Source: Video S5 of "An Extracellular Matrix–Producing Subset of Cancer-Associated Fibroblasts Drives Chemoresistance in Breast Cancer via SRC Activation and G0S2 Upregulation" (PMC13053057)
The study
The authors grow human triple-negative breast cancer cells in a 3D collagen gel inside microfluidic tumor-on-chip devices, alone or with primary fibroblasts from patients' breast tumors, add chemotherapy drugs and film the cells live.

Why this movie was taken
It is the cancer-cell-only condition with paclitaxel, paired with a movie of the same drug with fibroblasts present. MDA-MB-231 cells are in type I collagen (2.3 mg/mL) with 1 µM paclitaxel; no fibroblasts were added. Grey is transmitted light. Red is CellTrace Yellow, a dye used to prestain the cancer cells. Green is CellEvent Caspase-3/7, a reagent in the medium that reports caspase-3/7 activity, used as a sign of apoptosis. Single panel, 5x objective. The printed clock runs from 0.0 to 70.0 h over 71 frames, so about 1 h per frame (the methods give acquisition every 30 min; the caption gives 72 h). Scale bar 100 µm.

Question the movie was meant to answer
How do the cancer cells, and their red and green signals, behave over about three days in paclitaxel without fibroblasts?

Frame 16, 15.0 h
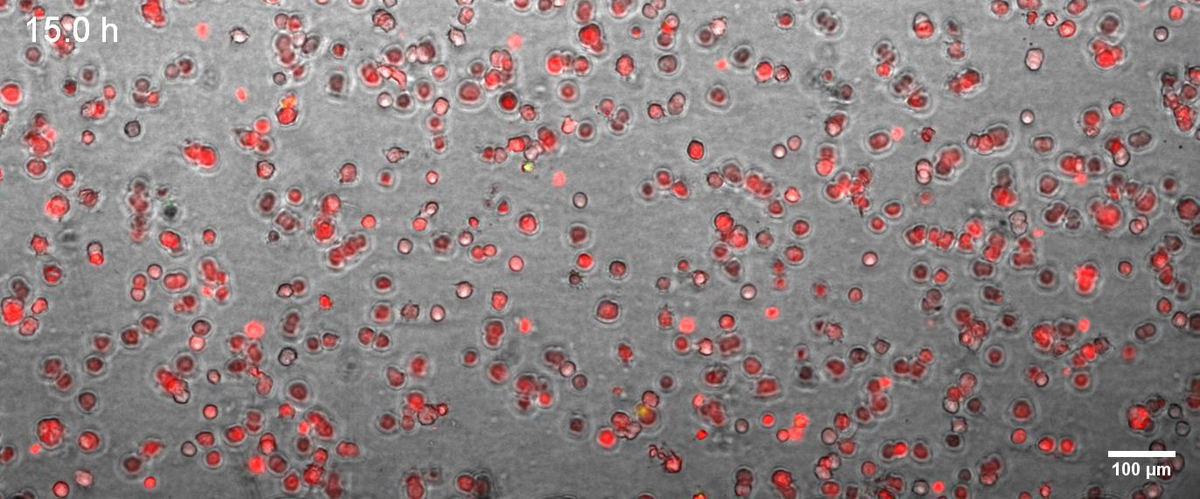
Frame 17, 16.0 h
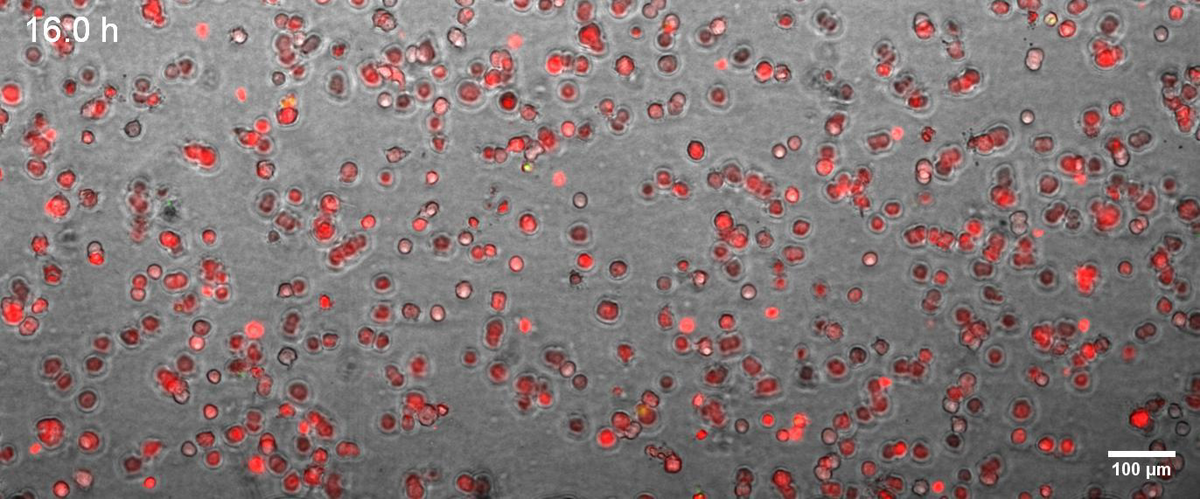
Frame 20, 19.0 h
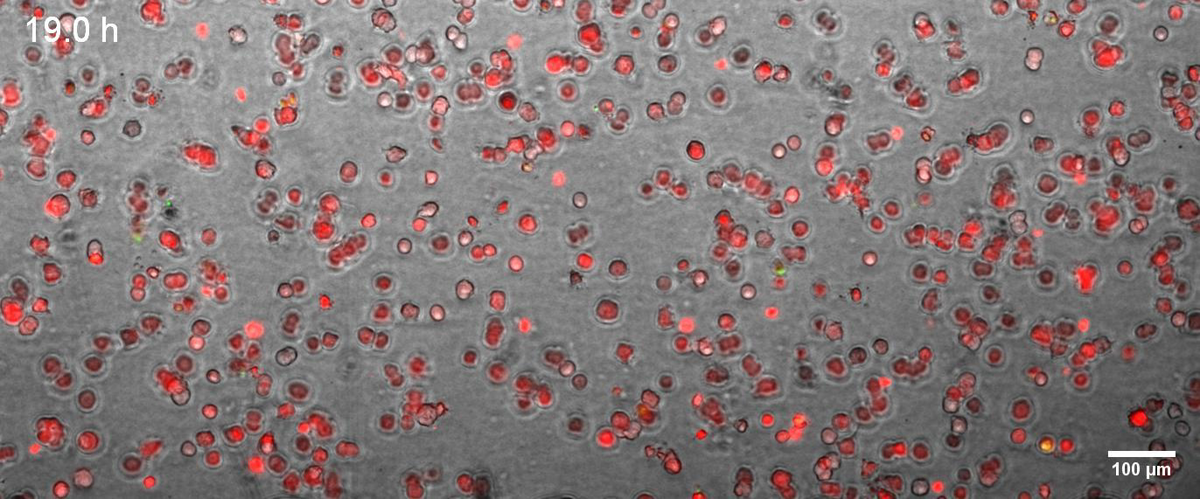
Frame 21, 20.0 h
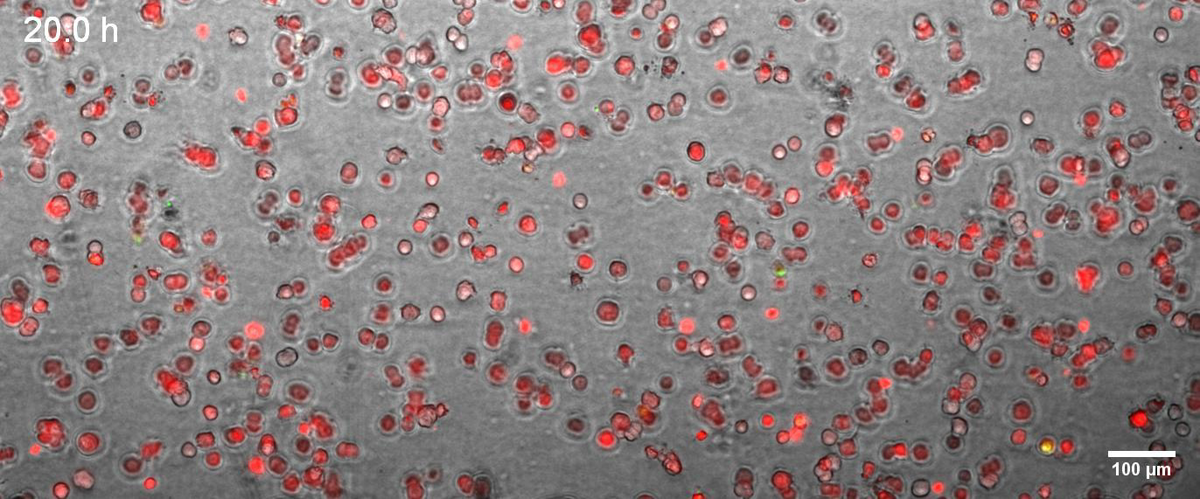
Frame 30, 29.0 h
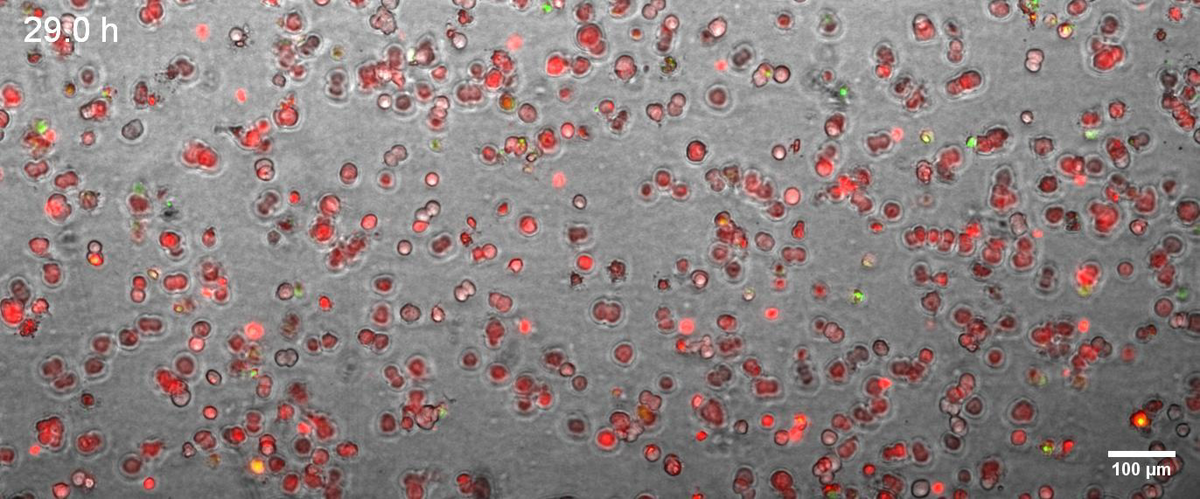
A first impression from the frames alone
One cell turns rough and weakly caspase-positive, returns to a smooth negative sphere for about 15 h, then dies with a second, stronger caspase signal. Seen: the cell is ragged from about 14 h and carries faint CellEvent signal at about 24-32 h. By 36 h it is round and smooth with no clear signal, and it stays so to about 50 h. It roughens again at 52 h and shows a bright, compact central CellEvent spot from about 64 h to 70 h. Known: prolonged mitotic arrest can cause sublethal caspase activation, and some cells can recover from early apoptosis (anastasis). Inference: this may be a long, drug-induced mitotic arrest with partial caspase activation, then slippage and delayed death, or a true recovery. A faint fragment from a neighbour lying over the cell could mimic the first signal. The notes treat signal loss as fading of dead bodies; here the loss coincides with recovery of shape.

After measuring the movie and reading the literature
Probably two overlapping cells, not one recovering
One object in the film (1 of 1 examined) gives a weak death signal, looks healthy again for about 17-19 hours and then dies, and the images fit two overlapping cells dying one after the other better than one cell recovering, but they cannot prove it.

The tests that would settle this, depth imaging and a nuclear marker, cannot be run on one 2D plane at 5x, so the reading is a judgement on one object. The reported sequence is real, but two overlapping cells explain it better (about 60%) than one recovering cell (about 20%).

Seen: at x=88, y=199 the object turns ragged at 13 h, has a weak caspase signal at 24-32 h, is smooth from about 34 to 51 h and collapses at 52 h. Early green peaks on the upper-left part at 27 h (47 units, lower part 0.7). The second signal begins in the lower part at 54 h and becomes a compact spot from 63 h.

Before 13 h the outline holds a pale sphere and a darker body. The sphere collapses at frame 14; the first green lies where it had been. That green does not disappear on rounding but lingers there until about 48 h, with granules at the same edge. A close look-alike at x=1091, y=123 has a pale body that goes ragged, then green, beside a partner that stays round for many hours; at least 3 of 15 other high-contrast objects show one part dying first.

Two props of the recovery reading are weak. A caspase-negative neighbour was as rough for a day, and 175 of 225 green loci halve without any need for recovery. Mitotic arrest is untested, and the signal precedes rounding.

Several measurements do not support two cells. The outline hardly shrinks. The red drop at collapse is not confined to the sphere, and similar drops occur in single-looking cells. One-sided green lies within the range of 30 single-outline deaths. Two lobes can also form from one apparently single cell here. Green lags collapse by about 11 h.

Of 23 other two-peak loci viewed in five movies, 0 showed clear recovery and 2 were ambiguous, one untreated; 42 flagged loci were not viewed.

The paper reports population apoptosis and survival only. Recovery after caspase activation in MDA-MB-231 is known after doxorubicin washout. What would be new, recovery and second death under continuous paclitaxel, is not shown. For this one object, a fixed-position green reading at 5x can merge what look like two deaths into one recovery.

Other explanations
1. One cell with sublethal caspase activity and recovery (anastasis), about 20%. For: steady outline area, unspecific red drop, one-sided green within the single-cell range, shape smoothing as green falls. Against: two parts at the start, residual green in place, second green starting elsewhere, roughness in a caspase-negative neighbour. Test needed: nuclear marker and z.

2. One cell in long mitotic arrest with partial caspase activation, slippage and delayed death, about 6%. For: paclitaxel and a smooth sphere for about 17-19 h. Against: caspase signal precedes rounding. No DNA or mitotic marker, so arrest itself is untested; a smooth arrested survivor is also possible under the two-cell reading.

3. A survivor engulfing its dead partner's remains, about 7%. The residue lies inside the survivor's projected outline; 2D cannot separate inside from above or below.

4. A fragment of a more distant neighbour, about 4%. No incoming body seen in 71 frames.

5. Drift, codec or display artefact, about 3%. Early 6-7 px shift, small later; no repeated frames (at most about 10% identical pixels); almost no red leak into green before 24 h.

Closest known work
Nearest opened: PMC10290709 (passages). MDA-MB-231 and BT474 cells survive executioner caspase activation; some shrunken green cells regain normal shape over 120 h. Same line; differs in drug (ADR), drug washout and lineage reporter. Left as new, only if the one-cell reading held: a single cell recovering shape under continuous paclitaxel and then dying with a second signal.
PMC9942801 (passages opened): HeLa cells survive direct caspase-3 activation; different cell and trigger.
PMC8034728 (passages opened): STAMP, same dyes and chip, red-to-green scoring; the passages read do not discuss overlapping cells giving double episodes.
Not opened, abstracts only: PMC4389791 and PMC4882748, caspase-dependent DNA damage after mitotic arrest, where caspase follows arrest; PMC6695441, non-professional phagocytosis.

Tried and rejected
- Red drop at f14 as proof of two bodies: rejected. Spread along the axis; similar one-frame drops in most of 16 objects, including single-looking cells.
- One-sided green as proof: rejected, within the range of 30 single-outline deaths.
- Outline area as cell count: ambiguous. 372 px at f9 against a median of 241 and 75th percentile of 309, but it does not halve later.
- Internal contrast as proof: not specific; rank 9 of 118, with some single-looking cells as high.
- Two-peak counts as a recovery rate: rejected; most viewed hits are neighbours or flickering corpses.
- Codec freezing as the source of residual green: no repeated-frame pattern, though compression limits small values.

